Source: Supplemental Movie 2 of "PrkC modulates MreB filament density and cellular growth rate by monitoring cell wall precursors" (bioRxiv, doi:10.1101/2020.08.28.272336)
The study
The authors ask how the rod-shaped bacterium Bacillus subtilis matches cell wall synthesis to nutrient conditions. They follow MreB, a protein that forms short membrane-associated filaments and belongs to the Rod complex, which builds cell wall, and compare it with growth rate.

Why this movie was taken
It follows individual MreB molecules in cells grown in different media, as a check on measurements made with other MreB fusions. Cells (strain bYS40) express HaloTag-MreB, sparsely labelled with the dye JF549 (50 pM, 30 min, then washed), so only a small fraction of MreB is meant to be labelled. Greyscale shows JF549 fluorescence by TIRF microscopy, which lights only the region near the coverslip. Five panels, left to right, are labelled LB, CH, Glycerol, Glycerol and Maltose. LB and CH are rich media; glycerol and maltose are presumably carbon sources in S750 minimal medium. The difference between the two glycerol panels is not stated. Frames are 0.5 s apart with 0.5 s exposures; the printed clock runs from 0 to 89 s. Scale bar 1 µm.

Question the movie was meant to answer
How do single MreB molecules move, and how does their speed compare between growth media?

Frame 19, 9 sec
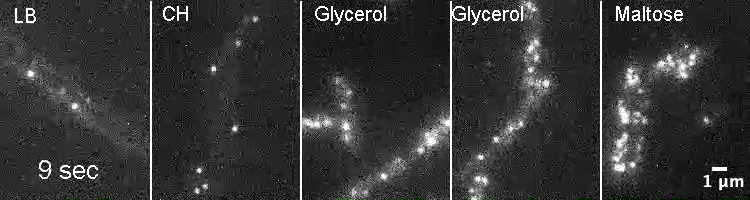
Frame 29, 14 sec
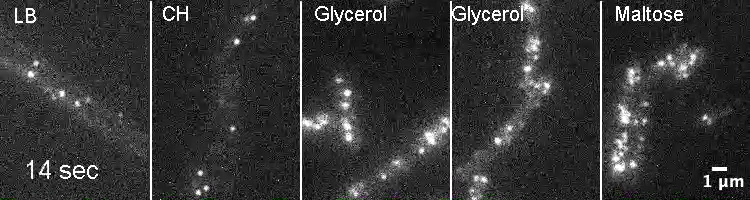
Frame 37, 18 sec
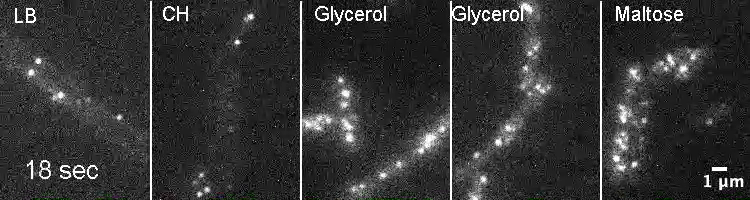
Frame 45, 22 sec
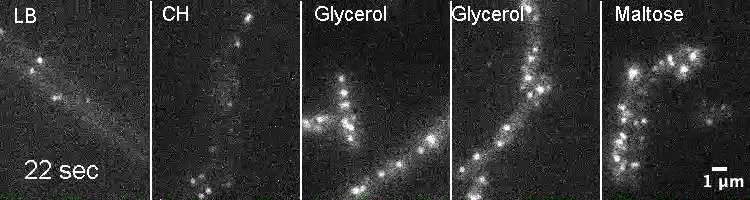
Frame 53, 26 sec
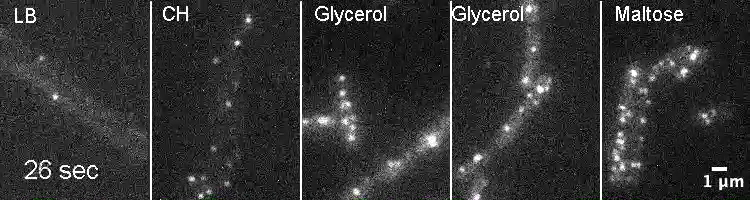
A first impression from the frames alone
Two CH molecules seem to use the same transverse lane in the same direction about a minute apart, with a nearby parallel lane used both ways. By eye in the contact sheets, a molecule crosses the bent end leftward by about 0.4 µm at roughly 9-23 s. A later molecule, first seen at about 74 s, crosses at nearly the same axial level and in the same direction through 89 s. A parallel path a few tenths of a µm lower carries a spot outward at about 30-43 s and a spot back along nearly the same line at about 56-74 s. The notes treat these as separate advances and do not mention the shared path. Rod complexes are usually thought to move independently, so repeated use of a hoop would suggest either one long-lived filament reporting through successive labelled subunits, a complex returning after a trip round the cell, or a track set by existing wall. Chance is quite possible because the visible strip is narrow.

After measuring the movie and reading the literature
MreB molecules retrace the same hoop
In one film of growing bacteria, two glowing molecules of the wall-building protein MreB cross one end of a cell along nearly the same narrow path, in the same direction, 69 seconds apart, and a neighbouring path is travelled out and back; a complex going right round the cell, one turning around, or plain chance could produce this.

MreB filaments carry the wall-building machinery round the rod, and TIRF shows only the strip facing the coverslip. The first reader noticed two molecules in the CH panel taking nearly the same path a minute apart, beside a path used both ways. The motion is there. Why the path is shared cannot be settled here: no test of identity on the far side is possible, and for the upper pair alone chance is not excluded.

Seen: at the bent end, spot A crosses leftward in frames 14-50 and spot D in frames 148-180. Headings agree within 3 degrees, the offset is 97 nm and the lag 69 s. Some offset may be drift. On the lower lane, the outward and returning spots differ by 63 nm and are probably one complex. It dims at the edge, falls to SNR 3.9 in one four-frame block, and comes back along a continuous S-shaped line. That is a reversal, one event.

Three more same-direction pairs lie within 13 nm of each other, at lags of 70, 53 and 40 s, all in the bottom-left cells. Random axial shifts of all 24 tracks expect about 1.1 same-direction pairs within 100 nm; 5 are seen. Leaving out the bent end and the doubtful dim pair keeps 3 against 0.7 (p=0.004). But leaving out the bottom-left cells removes the excess: 1 against 0.34, p=0.31. The test is post hoc, in one field with partly hand-curated tracks. None of the four other panels shows a clear excess. A lane-memory score found no repeat in the MreC and RodZ movies, but it also missed the visible case, so it decides nothing.

Inferred: a full turn is the leading reading of the upper pair, about 45%. D brightens gradually at the edge, and about 33 nm/s for 69 s is 2.3 µm, near a circumference inferred from a 0.8 µm body. Middlemiss et al. measured 128 s subunit lifetime, 41 nm/s, median runs of 1.61 µm and frequent reversals with the same dye, though their 13 s bleaching lifetime counts against one dye lasting the turn. Two bottom-left pairs have lags implying only 1.3-1.7 µm, and a third begins with a spot switching on in mid-face, so full turns do not explain them all.

The source paper plots only mean speed from this experiment (Fig. 1C); Fig. S1 adds none of it. What remains beyond Middlemiss et al. is the small axial offset between passes, in one region of one movie.

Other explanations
Independent complexes crossing by chance: about 35% for the upper pair. For: no excess outside the bottom-left cells (1 vs 0.34 expected, p=0.31), none clear in 4 other panels; 97 nm is several times the within-track scatter. Against: the bottom-left pairs (p=0.004 without A-D, 17 and 25), though that is another place and a post hoc test.

Separate complexes on a wall-set lane, or a train of complexes: about 10%. For: 6->23 and 9->21 lie within 13 nm, same direction, at lags short of a full turn. Against: 2 pairs in one small region; track 21 moves at 15 nm/s and pauses; no repeat elsewhere; Middlemiss et al. saw no pattern in where reversals and pauses occur.

A new or recovered dye on a filament already there: about 10% for D. For: spot 27 switches on in mid-face within about 2 frames at f155-157, so at least one pair is not an entry from the edge. Against: A, D and 23 brighten gradually.

Linking artefact, drift or compression: under 5% for the bright pairs. The later spot starts back near the beginning of the path; drift is about 1 px. Key frames every 30 frames and smoothing in frames 6-30 affect faint spots.

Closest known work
PMC11208587 (Middlemiss et al. 2024, opened in parts) is nearest: B. subtilis MreB-HaloTag sparsely labelled with JF549, followed round the circumference in vertical cells. Same: long-lived filaments, frequent reversals and pauses, median processive run 1.61 µm. It already covers the lower lane and makes a full turn plausible for the upper one. Left as new: only the axial offset between successive passes (97 nm for the upper pair; 9-13 nm for three bottom-left pairs), which the passages read do not report.

PMC5854468 (Hussain et al. 2018, abstract only): MreB orients along greatest curvature, which explains parallel transverse lanes. PMC7468405 (2020, abstract only): MreB, RodA and PbpH tracked at 500 ms and 20 ms. No paper measuring lane reuse was found in 7 searches.

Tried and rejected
Against the reading: (a) dropping the bottom-left cells removes the CH excess, 1 vs 0.34, p=0.31. (b) Generic tracker on five panels: 11 pairs within 100 nm against about 6-7 per 100 nm at larger offsets, not convincing; Gly1's 4 same-direction pairs match its next bins of 3, 3 and 4; Maltose has 1 same and 3 opposite; LB has none. That tracker also found only 2 of the CH same-direction pairs; A-D and 2->27 needed the curated tracks. (c) Lane-memory score: null on automatic cells, mixed on hand-drawn strips, and it failed on the known upper-lane case in a check. (d) 0->29 (383 nm), 13->29 (133 nm) and 5->16 (-362 nm) are near passes that are not lane reuse. Superseded: A-D speeds in a check used the wrong columns; a check is right. Spot brightness was not used to count dyes because the brightest spots near display saturation.

